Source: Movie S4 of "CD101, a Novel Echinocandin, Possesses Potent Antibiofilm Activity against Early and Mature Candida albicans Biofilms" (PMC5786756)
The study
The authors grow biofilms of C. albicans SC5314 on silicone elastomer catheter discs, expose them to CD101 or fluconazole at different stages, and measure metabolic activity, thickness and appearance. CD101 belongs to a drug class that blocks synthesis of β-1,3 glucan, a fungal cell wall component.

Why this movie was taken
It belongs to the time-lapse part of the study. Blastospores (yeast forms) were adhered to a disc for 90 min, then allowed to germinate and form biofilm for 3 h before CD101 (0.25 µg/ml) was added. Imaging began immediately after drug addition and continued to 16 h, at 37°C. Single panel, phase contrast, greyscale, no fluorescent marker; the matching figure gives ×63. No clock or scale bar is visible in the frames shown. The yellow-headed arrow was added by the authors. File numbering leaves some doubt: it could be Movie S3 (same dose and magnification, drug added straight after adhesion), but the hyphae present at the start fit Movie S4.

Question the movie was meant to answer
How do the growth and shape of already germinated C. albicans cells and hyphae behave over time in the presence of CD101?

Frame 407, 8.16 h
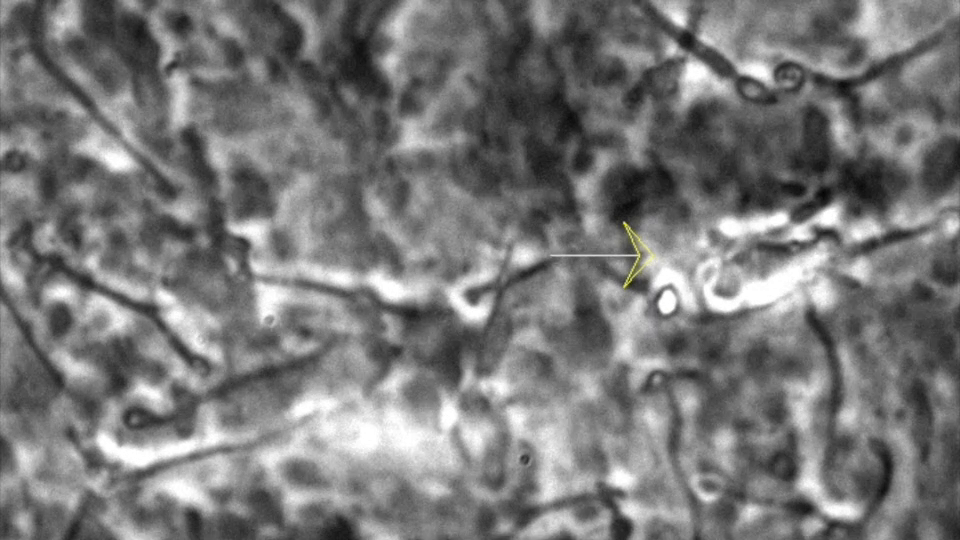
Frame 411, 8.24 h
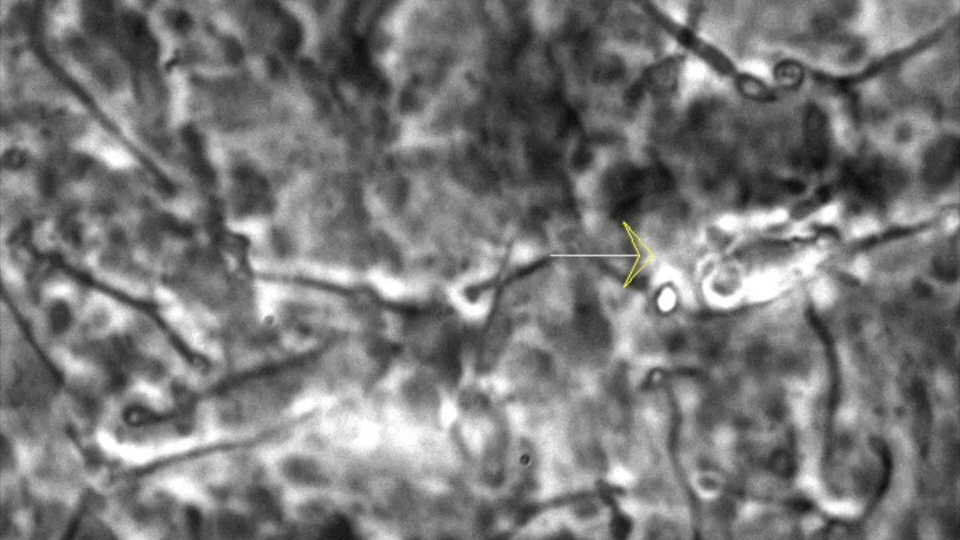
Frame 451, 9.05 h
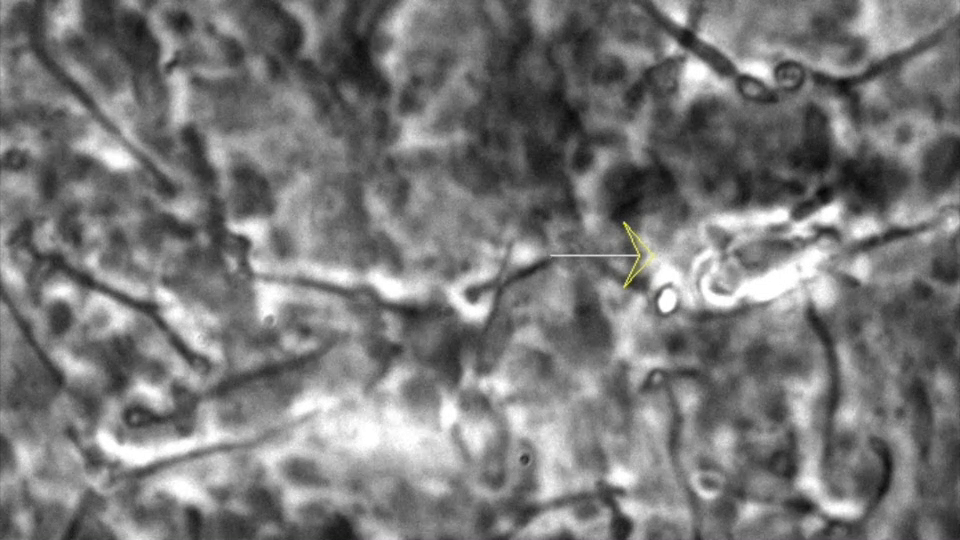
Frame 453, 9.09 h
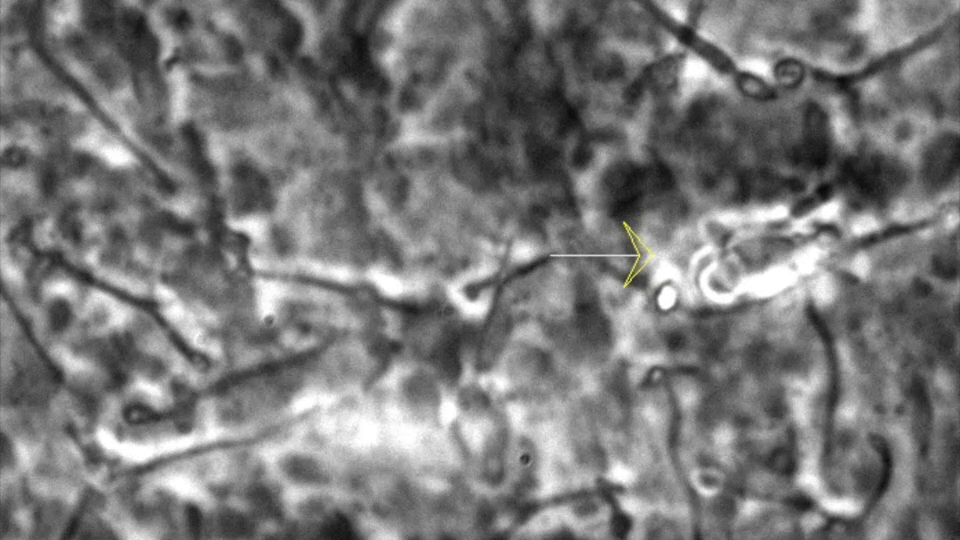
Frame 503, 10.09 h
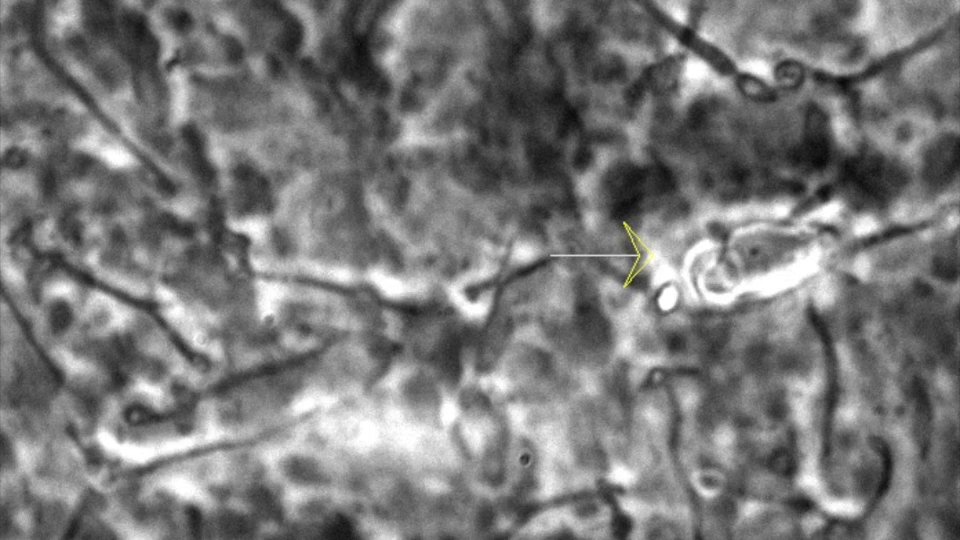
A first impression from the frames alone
Slow inflation punctuated by abrupt release and renewed swelling in a long-surviving pair of cells. Frames: this site expands for hours and rearranges abruptly near 7.4 h. The compartment inflates until about 10 h, the arrow-facing rim collapses near 11.1 h, and both profiles fill or broaden again by 14.95 h. Most other collapsed cells fail once and never recover. Established knowledge: echinocandin stress can trigger compensatory chitin synthesis. Inference: these cells may stretch, leak or partly tear, reseal with chitin, and swell again, so failure would not always be terminal. Passive swelling of dying compartments or slow rolling of overlapping cells could give a similar sequence.

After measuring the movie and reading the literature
Drug-treated Candida bulge collapses, then swells again
In one pair of Candida cells under a wall-weakening antifungal, a bulge at the cell end grew for hours, gave way within ten minutes and then swelled again for five hours, whereas none of six other cells that clearly swelled and failed did so; whether the part that swelled again had itself burst could not be tested.

Two things come first. No test here can show resealing: phase contrast has no marker for membrane, cytosol, chitin or depth. And the event is single: 1 of 7 sites that clearly swelled and then failed, counting three others in this movie and three in the sister x63 movie.

Echinocandins weaken the fungal wall, so a pressurised cell is expected to bulge and burst. The reader asked whether one pair of cells failed, recovered and swelled again.

The movie holds 96 distinct images about ten minutes apart. After registration this site shows abrupt steps at 7.36-7.52 h and 11.06-11.22 h, each about three times background change, with steady focus.

The steps differ. At the first, both cells shift together by 3-4 px while the neighbouring yeast and a distant control stay put: slippage, with no visible release. The second is a local collapse. A bright rim had advanced at about 8 px/h for 3.5 hours; within one interval it was gone, while body and hypha stayed still. The lobe edge then moved outward again, slowly until 13.7 h and faster afterwards, passing its earlier position in one direction but not in others. The main body did not refill; its lower edge receded. So there is one cycle, not two, and in one profile, not both.

Several observations count against recovery of the burst compartment. An inner rim lay inside the balloon before it failed, and the bright rim was replaced by a dark one, so an outer shell may have burst around a part that never did. The narrowing body may have passed contents into the lobe, which a dying cell could do passively. The six comparison cells did not refill; four barely changed, two kept changing but by fading, or by internal change and a brightening side bud. Most failed much earlier, so they are imperfect matches.

The source paper marks this object in Fig 6B as bulging or broken and reports bulging after 2-3 h and bursting at 8-10 h, without re-swelling; Fig 5 offers only stills. The nearest paper opened shows lysed Aspergillus tips refilling under caspofungin and calls C. albicans hyphal lysis unsalvageable, though survivors bud. Chitin rescue of C. albicans is established but was not seen here.

Verdict: a real, single event of a known kind. What is left as new is one unlabelled C. albicans site that swells again after a collapse. A cytosolic marker with a membrane-integrity dye would decide: loss of cytosol followed by recovery means resealing; no loss means an inner compartment survived.

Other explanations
(1) Rolling or slipping of overlapping cells. FOR: fits step 1, since all parts move 3-4 px together. AGAINST for step 2: body, anchor and hypha do not move. Untested: depth. About 0.85 for step 1, 0.15 for step 2.
(2) Passive swelling of a dying cell, or flow of body contents into the lobe. FOR: body lower edge recedes while the lobe grows; contents turn granular. AGAINST: the lobe speeds up after 13.7 h, which does not exclude passive flow. About 0.4 as driver of the re-swelling; compatible with the best explanation.
(3) Outer balloon bursts and a separate inner lobe or overlapping bud grows on. FOR: nested rims before collapse and a bright rim replaced by a dark one. AGAINST: at 180 deg one dark edge appears to drop back and advance again. About 0.3; this is the inner-compartment half of the best explanation.
(4) Focus, registration or splice artefact. AGAINST: steady background sharpness, zero background shift. Under 0.05.

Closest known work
PMC12884456 (opened), the nearest: live imaging under caspofungin. In Aspergillus fumigatus 33 of 81 lysed tips refill and regrow ('resuscitative growth'), remaining open to further lysis; local wall repair is presumed. Same: failure need not be terminal. Differs: another species and drug, fluorescence-proven cytosol recovery, true tip growth. In C. albicans it reports unsalvageable hyphal lysis and no apical salvage growth; survivors bud isotropically and can still lyse. Left as new: one unlabelled C. albicans site under CD101 that re-swells after a collapse, without proof that the same compartment burst.
PMC2271054 (opened): chitin synthesis and a salvage septum rescue C. albicans from caspofungin. Same: proposed mechanism. Differs: no collapse and re-swelling in the passages read.
PMC11069582 (opened): repeated tip lysis in Aspergillus, septal plugging, new tips growing into or around lysed compartments. Same: persistence after lysis, and a possible model for an inner compartment. Differs: mould.
PMC5786756 (source, opened): bulging and bursting only; the Kaneko et al. micafungin study it cites was not opened.
PMC12450983 (title and abstract opening only): caspofungin paradoxical growth in C. albicans.

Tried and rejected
Raw frame differencing was dominated by jitter and repeats; replaced by 96 distinct registered images. Optical flow under-resolved rim changes; block matching and radial kymographs used. Neighbour yeast as pressure gauge: moved only 1-2 px, apparent relaxation after 11.2 h (x 666.6 to 666.0) too small to use. Body edge fits at 75-90 deg jumped between edges, discarded.
My first count of 'about ten' comparison failures was too high. Rechecked site by site: (720,490) main and (690,415) S3 look like displacement or swelling, not failure; (45,225) main is too faint; three S3 sites only brighten or granulate. Six clear ones remain.
Change after failure: four of the six stay at or below the null p90 over 4.7 h (4.9, 6.9, 8.0, 4.4). Two do not: (790,60) main 27.6 against 15.4, a fading, shrinking cell; and (575,185) S3 16.2 against 13.1, internal change plus a brightening side bud while the body stays down. Image change alone therefore does not prove re-swelling; direction was judged by eye. The main-movie comparators failed by 4.7 h, so they are imperfect matches for an 11 h failure. No closer paper on burst-and-refill in Candida was found.

